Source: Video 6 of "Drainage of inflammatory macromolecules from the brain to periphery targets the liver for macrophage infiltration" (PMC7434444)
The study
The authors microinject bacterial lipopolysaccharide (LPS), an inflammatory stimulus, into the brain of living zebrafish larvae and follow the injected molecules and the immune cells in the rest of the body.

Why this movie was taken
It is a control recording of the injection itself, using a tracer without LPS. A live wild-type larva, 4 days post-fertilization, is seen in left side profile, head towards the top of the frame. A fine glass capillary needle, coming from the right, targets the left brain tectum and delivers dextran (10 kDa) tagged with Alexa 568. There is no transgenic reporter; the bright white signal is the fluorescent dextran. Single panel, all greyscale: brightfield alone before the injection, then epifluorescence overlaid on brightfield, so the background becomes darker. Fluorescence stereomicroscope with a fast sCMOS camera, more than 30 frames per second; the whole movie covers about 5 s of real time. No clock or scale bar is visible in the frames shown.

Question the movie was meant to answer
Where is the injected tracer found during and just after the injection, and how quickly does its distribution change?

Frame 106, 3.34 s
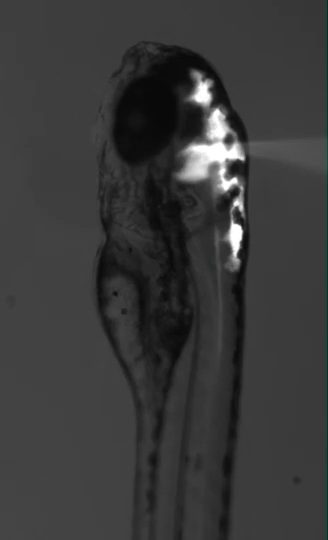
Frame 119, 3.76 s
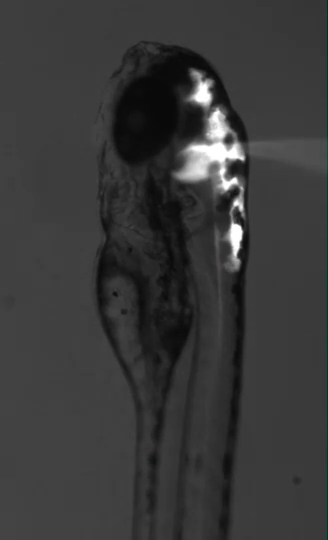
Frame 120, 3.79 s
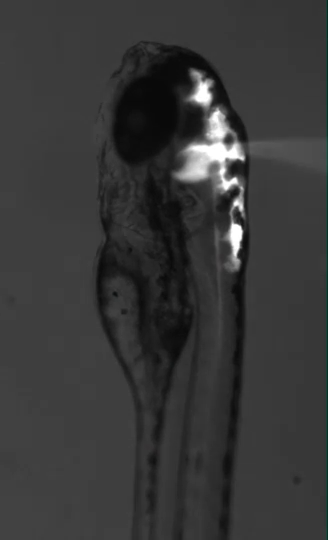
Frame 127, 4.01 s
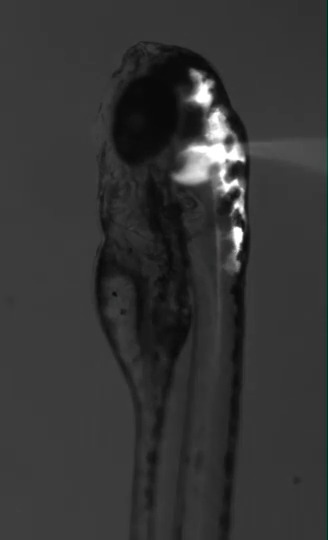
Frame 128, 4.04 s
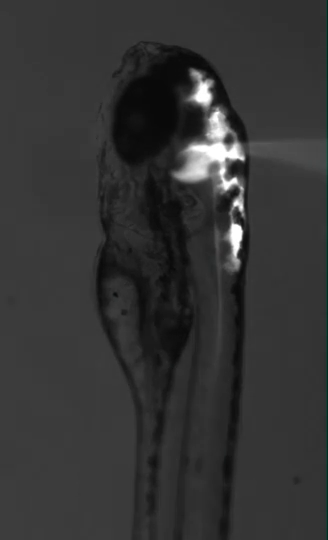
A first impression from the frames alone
The canal front advances, stalls, then advances again while brain pools are almost still. Seen: the thread lengthens quickly after the pulse, nearly stops from about 3.34 s to about 4.2 s, then its detectable tail end moves farther into the trunk by 5.00 s. Brain pool outlines barely change during the second step. A single decaying pressure pulse should give monotonic slowing. Inference: the second step could reflect residual needle pressure, slow elastic recoil of distended ventricles, a small body or muscle-driven CSF shift, or a narrow or gated canal entrance that yields late. Falling transmitted light and video compression could create part of this apparent restart.

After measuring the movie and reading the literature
Brain-injected dye moves down spinal canal in steps
In one larval zebrafish, dye injected into the brain ran down the spinal canal, stood still for about a second, then moved on and brightened, for a reason the movie cannot settle.

Two limits first. This is one larva and one restart. And the only test of cause that the movie allows, whether front steps follow trunk twitches, came out negative (circular-shift p = 0.61), though with three bursts it has little power.

The observation itself holds. Dextran puffed into the tectum fills the brain ventricles within a frame or two, and a thin thread then runs down the spinal central canal. Its half-plateau front moved at about 147 px/s until frame 103, made no net progress for about one second (frames 103-134), then moved at about 66 px/s until frame 152. A purely decelerating front fits clearly worse than a free monotone one (RMS 7.9 vs 2.5 px). The second step brings dye: total canal signal rises by about 1.6-fold, in the middle and distal canal, while the proximal canal dims slightly.

Artefacts were tested. Smoothly slowing artificial fronts, given the real motion and light fall and re-encoded 20 ways, never copied the effect: 0 of 20 stalled, and none restarted as fast. The larger light fall before injection creates no positive canal signal, and line width stays constant, so this is not refocusing. The needle, filled with the same dye, brightens by at most 18% against about 75% in the mid-canal. Still, compression visibly erases and restores the tip during the stall, the light fade overlaps the restart, and the original file is unavailable; exact positions in the stall, and any apparent retreat, should not be trusted.

The first reader listed several causes without choosing, and the movie cannot choose either. Trunk and gut jerk in four bursts after injection, with none comparable before it or after frame 130. Of the three later bursts, one is followed by the restart, one contains a step and one gives none. Contraction is known to raise central-canal flow in embryos (PMC6989091), which keeps this the leading single candidate, at about one in three. A small late release from the needle is next: its near-tip signal rises as the restart begins, and saturated pools would hide a small bolus.

The source paper says only that the canal fills after the ventricles; the four figures viewed plot no canal kinetics. Video 7, one frame per ten seconds, cannot test the step.

Overall: a real two-step advance in the displayed movie, cause open, of modest interest. A paralysed larva, a vented needle and uncompressed fluorescence-only frames would settle it.

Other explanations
1. Residual needle pressure or a second small bolus (about 25%). For: pneumatic injector, needle still in place, near-tip needle signal up 15-18% from about frame 130. Against: upstream thread, pool extent and pool area do not grow, though saturation would hide a small bolus.
2. Compression plus changing transmitted light as the main cause (about 20%). For: the tip is erased and restored at block refreshes; the restart tracks the second half of the light fall. Against: light fell from frame 119 to 131 with no advance; 75-90% of canal pixels were refreshed around frames 126-130 with the front still near row 355; no false signal in the pre-injection fade; 0 of 20 re-encoded smooth fronts copy the effect. Not excluded: the authors' own encoder and display steps.
3. Elastic recoil of stretched ventricles or late opening of a narrow canal entrance (about 15%). Recoil alone should slow smoothly; pool area shrinks slowly, but the light fall confounds this.
4. Roll or refocusing of the trunk (about 5%). Line width is constant and the proximal canal dims while the distal canal brightens.

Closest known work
Nearest, PMC6989091 (relevant passages opened): in 30 hpf embryos muscle contraction transiently raises central-canal flow and speeds the front of 20 nm beads; the unperturbed front follows the square root of time. Same: canal transport that is not fixed in speed and can be raised by body contraction. Differs: age, beads over minutes to hours, no injection pulse. Left as new: a pause of about one second and restart of a dextran front during the injection itself at 4 dpf, in one larva, cause unknown.
PMC4915066 (opened): ventricle-to-ventricle CSF movement partly dependent on heartbeat; no canal front steps in the passages read.
PMC2791086 (opened): dye-injection protocol; higher pressure advised when dye does not reach the forebrain; no canal kinetics.
PMC6143598 (abstract only): bidirectional canal flow, slower posterior transport with reduced cilia motility.
Olstad et al. (cited inside PMC6989091, not opened): contraction causes massive transient ventricular flow.

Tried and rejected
Twitch-to-step timing: circular-shift p = 0.61, with one of three later bursts giving no step, so the link is kept only as a candidate. The first front detector (maximum over seven columns) was noisy, and the synthetic control built on it did not follow its known front; replaced by a matched detector that does. A fixed threshold of 5 fails after about frame 144, so plateau-normalised fronts were used. Backward tip movement at frames 108-114 was rejected as a finding, because it coincides with body motion and coarse block refresh. Bath-debris registration was noise. Two pool-margin boxes missed the pools. A dextran-versus-LPS difference in canal entry was not pursued: different tracer, mounting and injection, and a second LPS larva shows the canal by 5 min.

